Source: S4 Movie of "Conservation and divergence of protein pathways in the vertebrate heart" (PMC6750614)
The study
The authors compare the heart proteins of pig, mouse and two Xenopus frogs, then use TALENs to mutate Kcp, a secreted cysteine-rich protein that modulates BMP and TGF-beta signalling, in Xenopus laevis.

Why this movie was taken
To examine heart function in living, tricaine-sedated froglets at Stage 64. The caption gives the genotype as homozygous Kcp exon 2 mutant, an independent replicate of S1 and S3 Movies; the printed animal ID (KCP_F1.1.2) does not itself confirm genotype. Single panel: thoracic ultrasound in grey, blood flow (Doppler) in red inside the yellow box. Methods say imaging targeted the ventricle, but no structure is labelled. The caption puts dorsal at top; Methods say animals lay dorsal side down. Depth scale at right in mm (1 to 8). Printed frequency is 40 MHz (Methods: 30 MHz). A counter runs from 1 to 100; no clock is printed and the frame interval is unknown. The traces and BPM readout below are machine overlays the paper does not explain.

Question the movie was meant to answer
What does blood flow look like in the heart region of this froglet, and how does it change over time?

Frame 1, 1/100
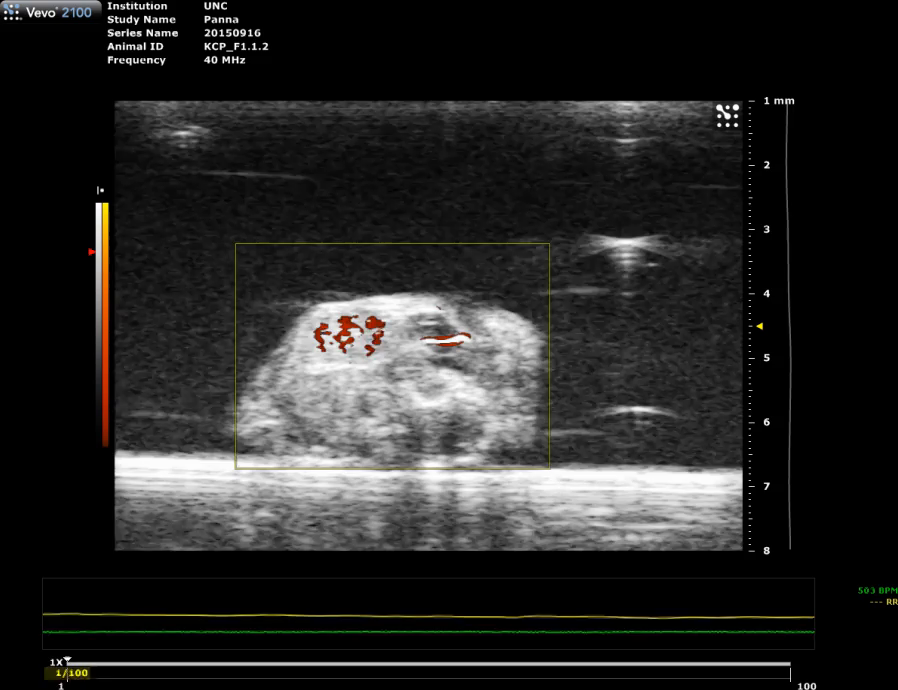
The froglet's heart drives blood through a thorax only about 2.5 mm deep. In frogs generally, two atria fill a single ventricle whose spongy, trabeculated muscle squeezes blood into the conus arteriosus and on to the lung, skin and body arteries. Kcp is secreted and modulates BMP and TGF-beta signalling, pathways that guide heart formation, so the movie probes how blood moves in a reported homozygous exon 2 mutant that has survived to Stage 64.

Doppler currently detects motion at two sites, both within about 1 mm of the body surface nearest the probe. One is a cluster of irregular patches inside echo-rich tissue; the other is a thin streak beside a darker, possibly fluid-filled space. The patches could be blood threading between ventricular trabeculae, and the streak a vessel or chamber edge, but neither is labelled. The streak surrounds a very strong echo, so a moving wall or interface could also produce it.

The shallow position would suit a ventral heart if the animal lies dorsal side down, though the caption says the opposite. One frame cannot give beat phase or flow direction. The nearly flat traces and a 503 BPM readout, implausibly fast for a frog, give no trustworthy rate.

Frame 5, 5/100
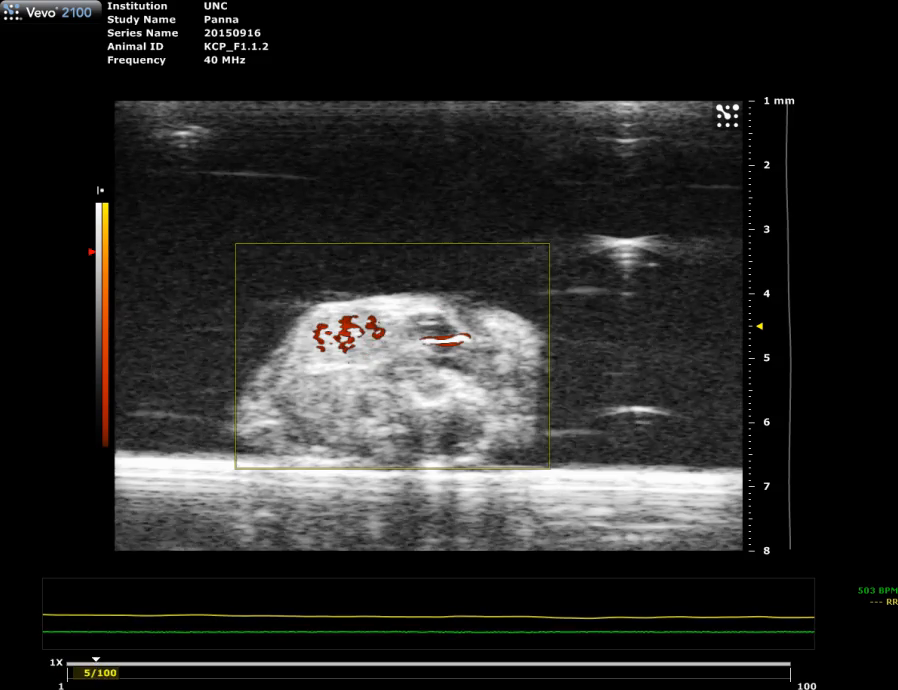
Flow is fading in one part of the patchy region while the rest carries on. The patch nearest the streak loses its deeper lobe step by step, first thinning, then leaving a small remnant that is gone by 5/100, and its upper part narrows too. The other patches keep nearly the same shape. Blood in that part has probably slowed, or its moving volume has fallen, below what Doppler can detect, as might happen between pulses or as spaces in a spongy ventricle empty. A slight shift of tissue through the imaging plane could look the same, although the body outline and the echo-rich tissue show no visible contraction.

The streak barely changes over the same frames. That steadiness slightly favours a strongly reflecting interface over pulsing blood, though a vessel with steady flow remains possible. With no full rise and fall yet, this is not a demonstrated heartbeat.

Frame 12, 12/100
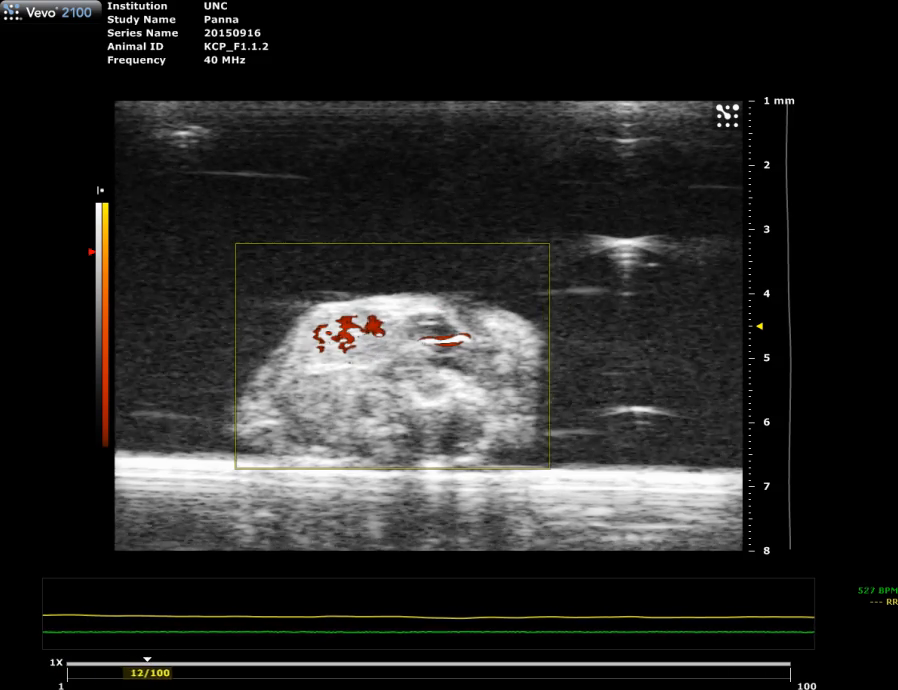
Detectable flow is returning to the shallower part of the patch nearest the streak, while its deeper lobe stays lost. The patch keeps shrinking to about 7/100, begins to recover near the body surface at 9/100, and by 12/100 is a broad, solid area reaching toward the middle patch. Apart from a speck at 7–8/100, the deep space that carried flow at the start shows almost none through 12/100. Meanwhile the patch farthest from the streak thins into an arc with separate dots, and the middle patch fills out slightly.

Blood has probably sped up again near the surface but remains below the Doppler detection limit deeper down, so neighbouring spaces of a trabeculated ventricle may be filling or emptying unevenly. The echo texture of the tissue just deep to the patches also changes slightly at about 6–10/100, while the skin and the deeper body keep theirs. A small local movement, perhaps of the heart wall, therefore accompanies the low point, though tissue shifting through the plane could explain both.

One fall and a partial recovery cannot establish a rhythm. The streak stays nearly constant, still favouring a reflecting interface. The BPM readout, now 527, remains untrustworthy.

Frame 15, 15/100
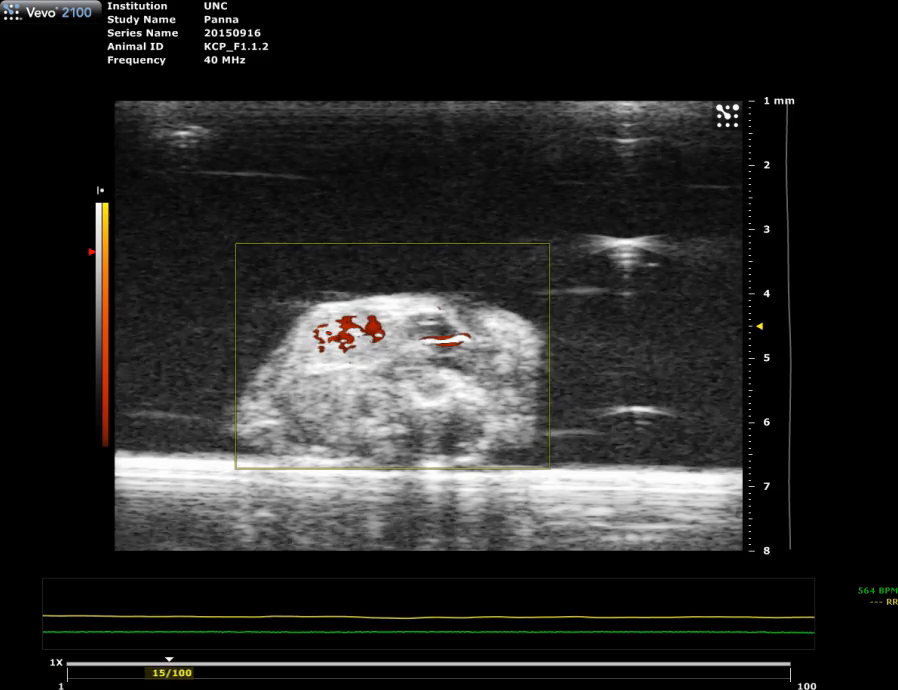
Moving blood is now detectable again in part of the deeper space nearest the streak, while flow weakens farthest from it. By 15/100 the near patch has narrowed toward the body surface and widened at its deeper end, regaining the upper part of the lobe that was lost around 5/100; the deepest tip of that lobe is still silent. The return has therefore taken about ten counts. The middle patch's deeper part stays filled out, while the far arc breaks into small pieces.

Those fragments probably mark flow slowing close to the Doppler detection limit, rather than blood stopping. Connected spaces in a trabeculated ventricle could fill or empty slightly out of step in this way, but the patches give no direction, so filling and ejection cannot be told apart. The tissue around the patches is quiet again and the body outline is steady, so this return has no obvious movement behind it, although shifts of tissue through the plane are not excluded.

The streak is essentially unchanged, which again fits a reflecting interface better than pulsing flow.

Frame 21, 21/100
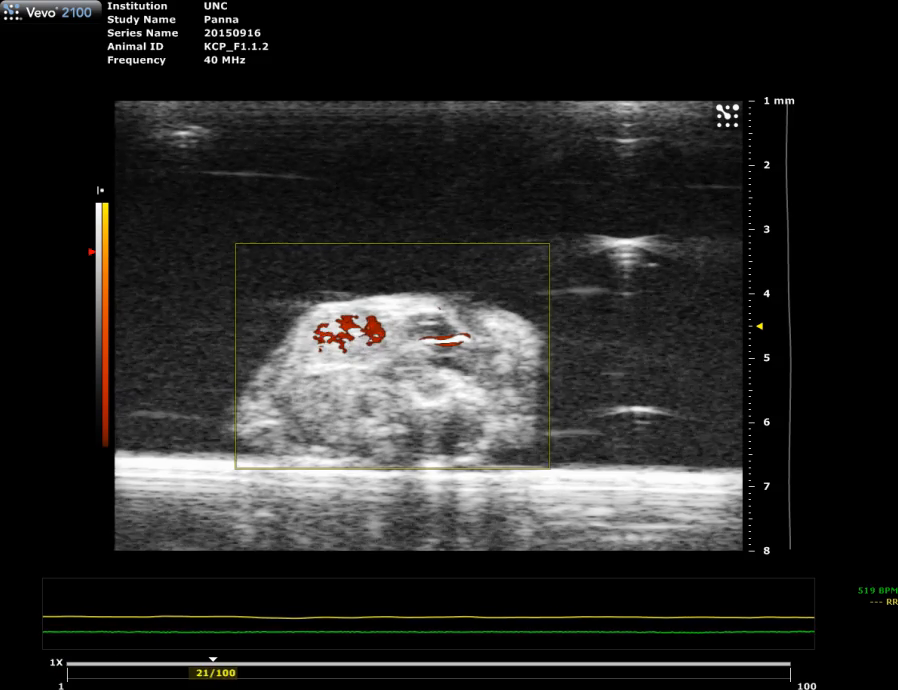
Moving blood is becoming detectable again in the space farthest from the streak, while flow nearest the streak stays strong. The far fragments rejoin into a thicker arc that now links with the deeper part of the middle patch, and the near patch broadens and extends a little deeper. The middle patch's deeper part has itself become thinner and more ragged.

The far region has now faded and recovered, as the near region did earlier, but later. That staggered return fits blood passing through connected trabecular spaces slightly out of step. However, near and far flow now strengthen together, so the opposite changes seen earlier are not a fixed exchange between them. Flow hovering around the Doppler detection limit, or slight movement of tissue through the plane, could also produce this pattern.

The streak and body outline remain steady, and no wall contraction is visible, so neither a heartbeat period nor a filling or ejection phase can be assigned.

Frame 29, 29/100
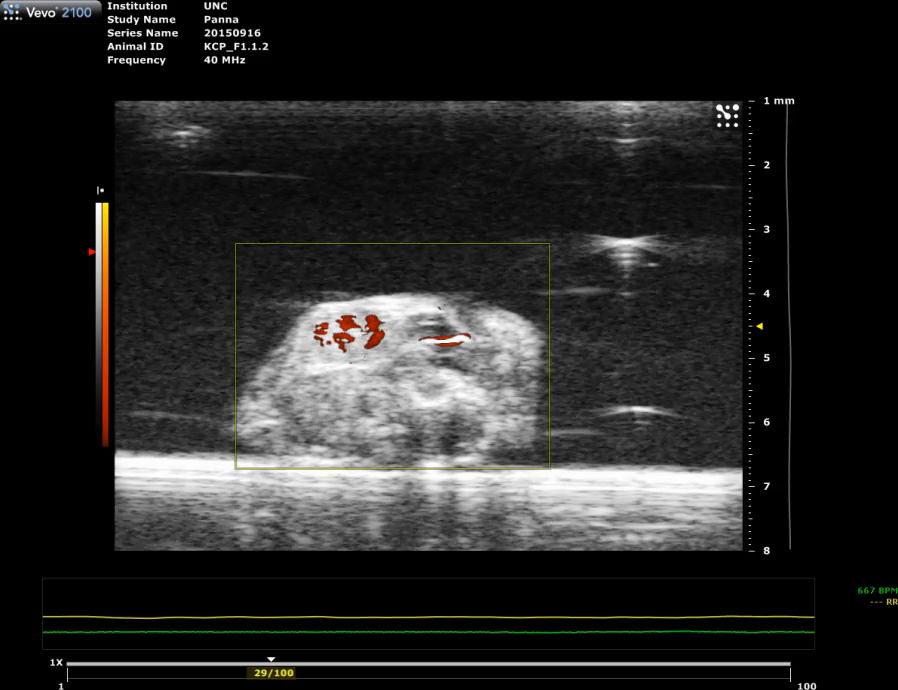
Flow is separating again into several small channels. The bridge that had joined the far arc to the deeper part of the middle patch soon breaks, leaving fragments on the far side. Meanwhile the middle patch's deeper part consolidates into a compact island, detached from its upper part. The near patch narrows at its waist while its deeper end stays strong and reaches slightly farther from the body surface.

Blood is probably slowing in some small spaces while moving detectably in others, as a trabeculated ventricle might allow. The bridge was so brief that it weakens my earlier suggestion of blood passing through connected spaces in a staggered order: flow there may simply have hovered near the Doppler detection limit. Slight tissue movement through the plane also remains possible.

The whole cluster never falls silent together, and no wall contraction is visible, so no beat can be marked. The streak remains steady. The BPM readout climbs from 519 to 667 without any matching change in the flow pattern, further reason to distrust it.

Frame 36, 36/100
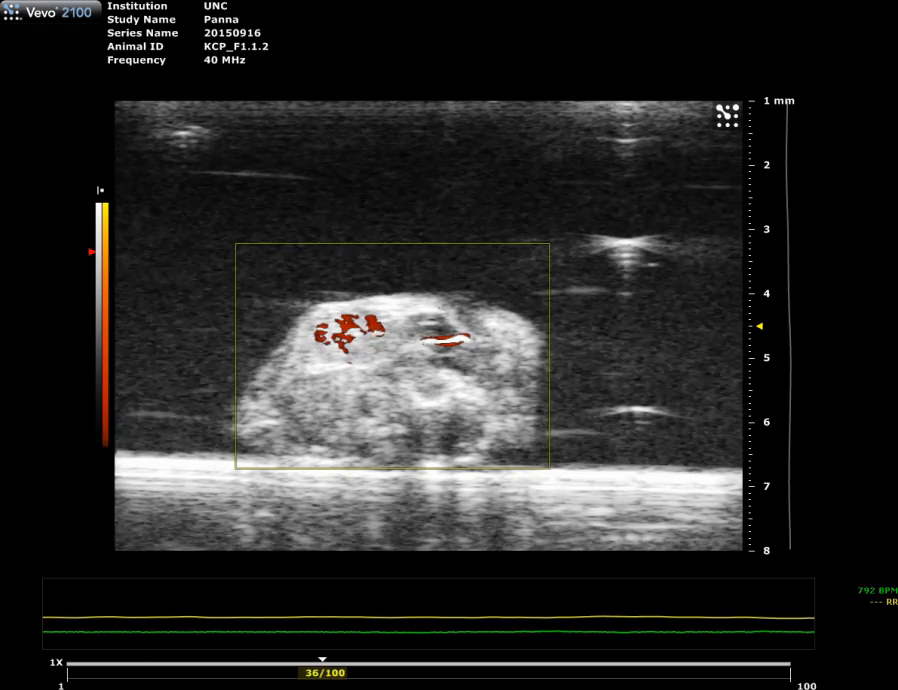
Flow is fading again from the deeper part of the patch nearest the streak, the same place that lost it around 5/100. The lobe draws back from its deepest tip after about 30/100, is pinched off as an island at 32/100, hollows, and is gone by 35–36/100, leaving only the part closer to the body surface. Blood there has probably slowed below the Doppler detection limit.

Tissue moves at the same time. From 30 to 33/100 brief specks of motion appear along the body surface, beside the dark space and under the cluster, and the skin echo changes for a single count at 32/100, as a small twitch or breathing movement might cause. The tissue just deep to the patches alters its echo texture for longer, at about 31–37/100, much as it did near 6–10/100. Flow loss and local tissue movement have now coincided twice, about 27–30 counts apart. That favours a recurring mechanical event, perhaps the heartbeat, over random flicker, but it also means that movement of tissue through the plane may cause part of the flow change.

Meanwhile flow reconnects the upper and deeper parts of the middle patch, and the far fragments merge into a compact arc, so the cluster does not fade together. The streak changes only slightly.

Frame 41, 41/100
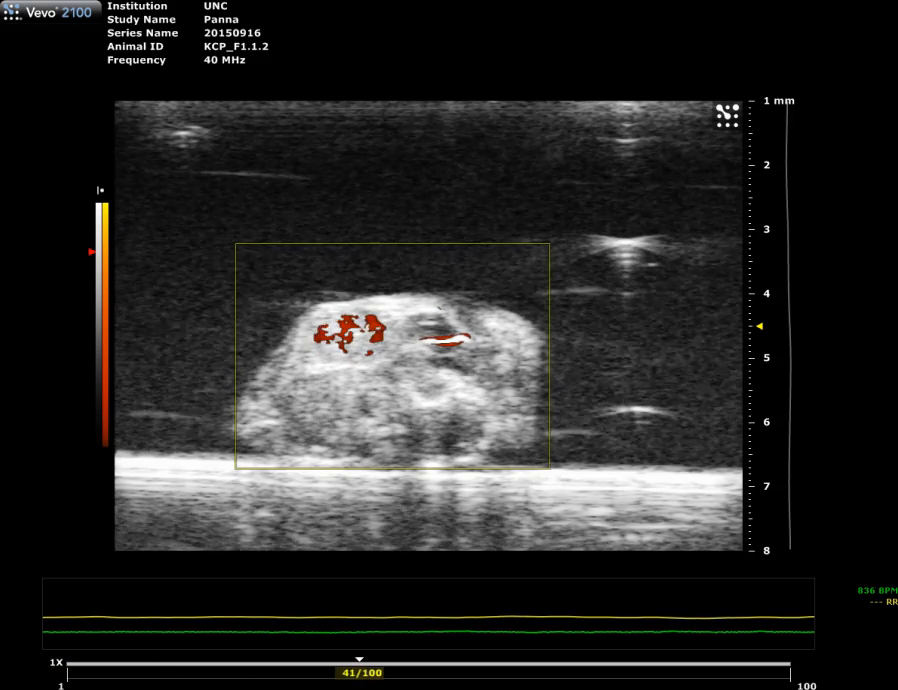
Flow is returning to the deeper part of the patch nearest the streak, completing a second fall and recovery at this site. A narrow tail reappears almost at once, becomes a nearly detached lobe around 39/100 and rejoins the upper part by 41/100, while a small separate spot of flow emerges deeper still by 40/100. Blood there has probably sped up past the Doppler detection limit, as a new pulse entering or leaving small ventricular spaces might cause.

This return takes only three to five counts, whereas after the loss near 5/100 the deeper lobe stayed silent for about ten. The sequence of loss and return has repeated, which supports recurrent flow, but its timing differs and two cycles at one site do not establish a rhythm. The tissue below the patches becomes quiet again by about 38/100, so its movement and the flow loss end at nearly the same time.

The far arc spreads and meets the middle patch by about 38/100, so flow is rising at both ends of the cluster. Neither the streak nor the body outline changes appreciably. The BPM readout, now 836, remains implausible.

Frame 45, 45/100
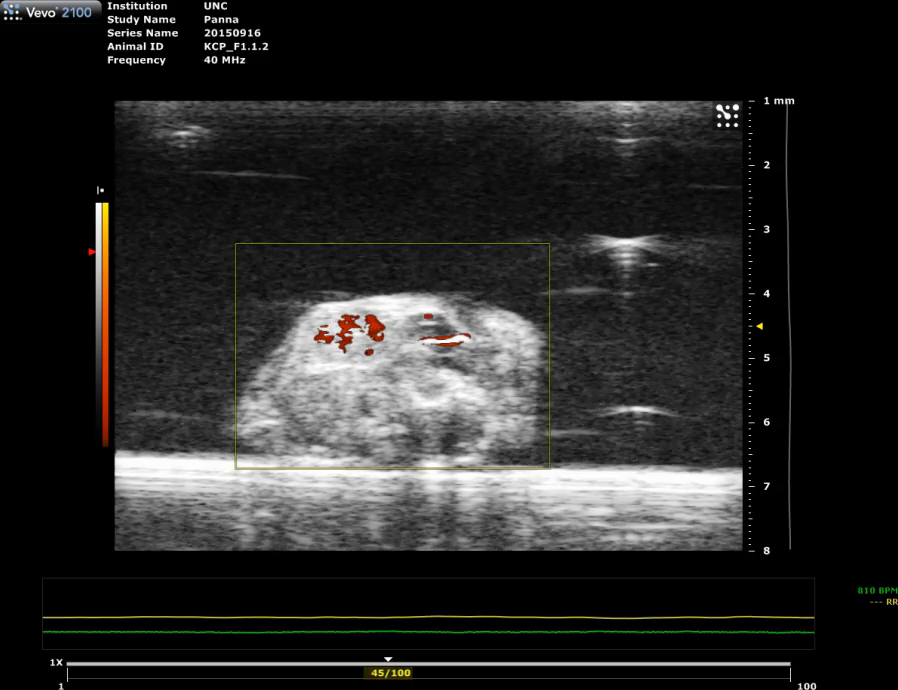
Blood keeps moving through the recovered space nearest the streak, while detectable flow weakens again at the far end of the cluster. The near patch fills into a more solid column by about 43/100 and holds there, and the separate deeper spot grows rounder, so the recovery seen by 41/100 was not a brief flicker. The far arc meanwhile thins, loses its link with the middle patch and starts to break up.

Near and far flow have therefore parted again after rising together, which fits small trabecular spaces carrying pulses out of step, though the link was short-lived and may only have hovered near the detection limit. Small tissue shifts could also contribute.

A new spot of motion appears at 45/100 on the side of the dark space nearest the body surface. If that space is a fluid-filled chamber or vessel, this could be blood or a moving wall, but a single appearance could equally be noise. The streak holds steady, and no wall contraction is visible.

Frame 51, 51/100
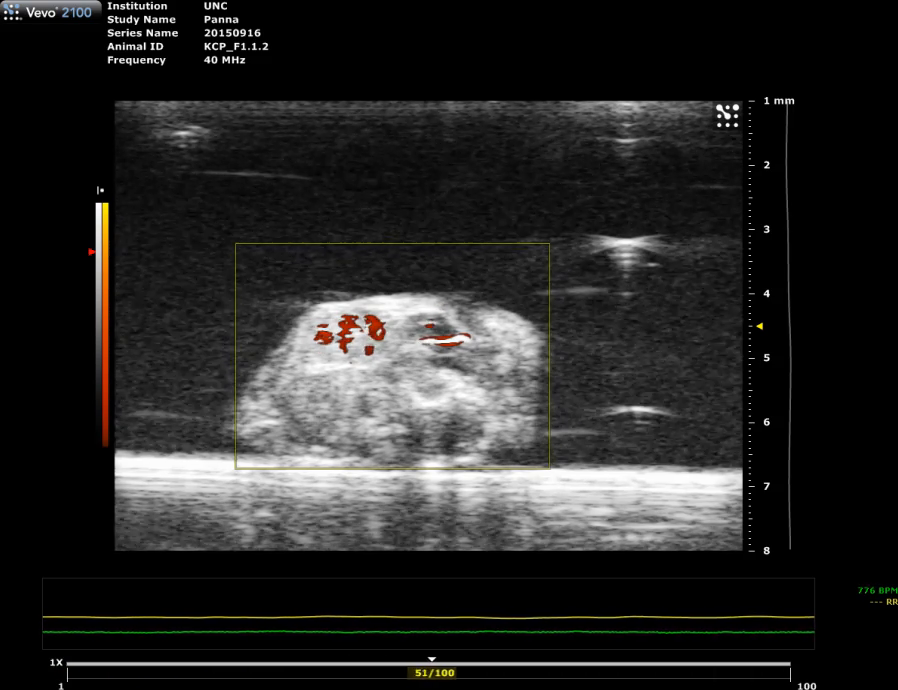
Something inside the dark space is moving, and it persists: the small Doppler spot seen at 45/100 remains through 51/100 and travels about 0.15 mm deeper, toward the streak. It starts on the body-surface side of the short, bright echo in that space, crosses that echo at about 48–49/100 and emerges on its deeper side. That steady passage makes random noise unlikely. It also argues against a signal fixed to the echo itself, which stays in place. A small particle or parcel of blood drifting through the space would fit, as would a thin moving leaflet; with the space unlabelled, a valve or chamber cannot be named.

In the patchy cluster, the near patch starts to hollow in its lower half while the separate spot below it enlarges. Blood may be slowing in one small trabecular space as it quickens in the next. Similar hollowing preceded the loss near 36/100, but it comes sooner here; another loss now would break the roughly 30-count spacing. The far fragments gather into a compact patch, still separate from the middle one, which barely changes. The streak is steady, and no clear wall contraction marks a beat.

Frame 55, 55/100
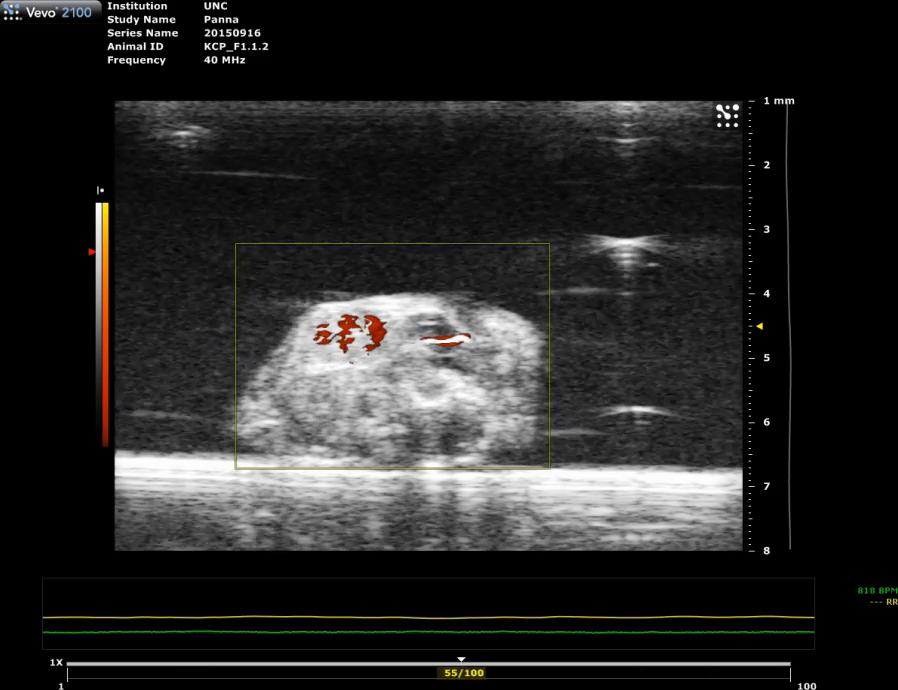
Blood flow strengthens again in the space nearest the streak, while the motion inside the dark space dies away. The near patch's hollow fills in, and its deeper end extends to the level of the separate spot, so by 55/100 they form one nearly solid column with only a speck beyond. The hollowing at 51/100 therefore did not herald another loss: blood there probably slowed briefly near the Doppler detection limit, and the roughly 30-count spacing remains untested.

The spot in the dark space shrinks by 52/100 and is gone by 53/100, after about eight counts, yet the short bright echo beside it stays. A brief movement of a wall or leaflet, or a short spurt of blood, would fit this better than a fixed reflector, but one episode cannot link it to a beat.

Flow at the far end thins and splits while the middle patch holds, so the cluster still does not change in unison. The streak stays steady, and no wall contraction is visible.

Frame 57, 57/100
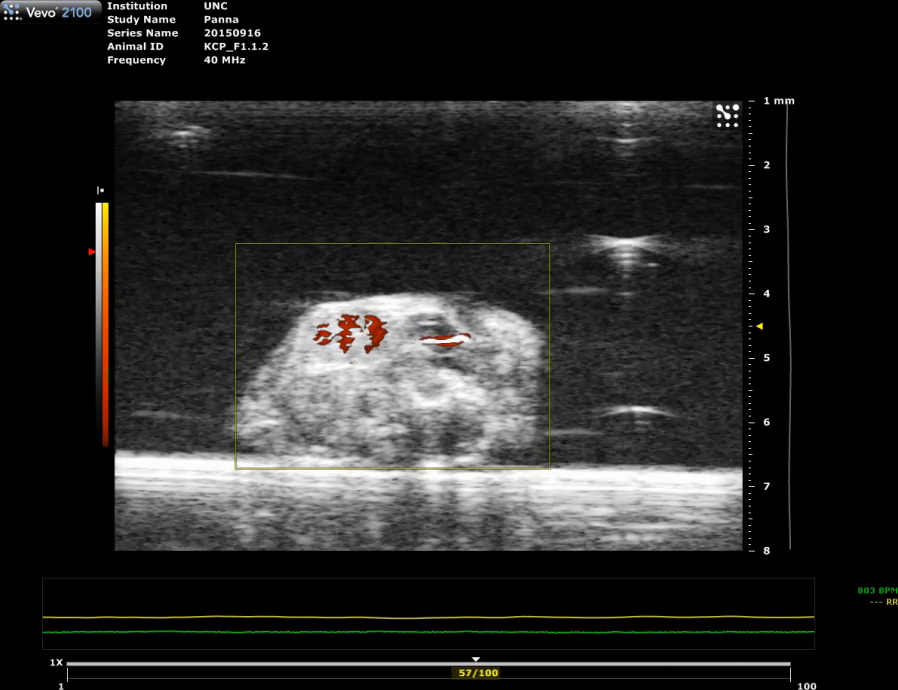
Blood flow holds nearly steady over these two counts, with the space nearest the streak still carrying the strongest signal. The near patch stays one continuous column and becomes slightly more solid toward its deeper end, where the last separate speck is no longer distinct. The merger seen by 55/100 therefore persists, as expected if blood in that small space is still moving well above the Doppler detection limit.

The middle patch keeps its form and the far fragments stay small and split, changes too slight to separate from flow hovering near that limit. No motion returns to the dark space, although its short bright echo remains, so the earlier episode there still looks transient.

The streak and body outline are unchanged and no wall contraction is visible. This short plateau gives no beat phase, and the near site's next loss, if one comes, is still needed to test a rhythm.

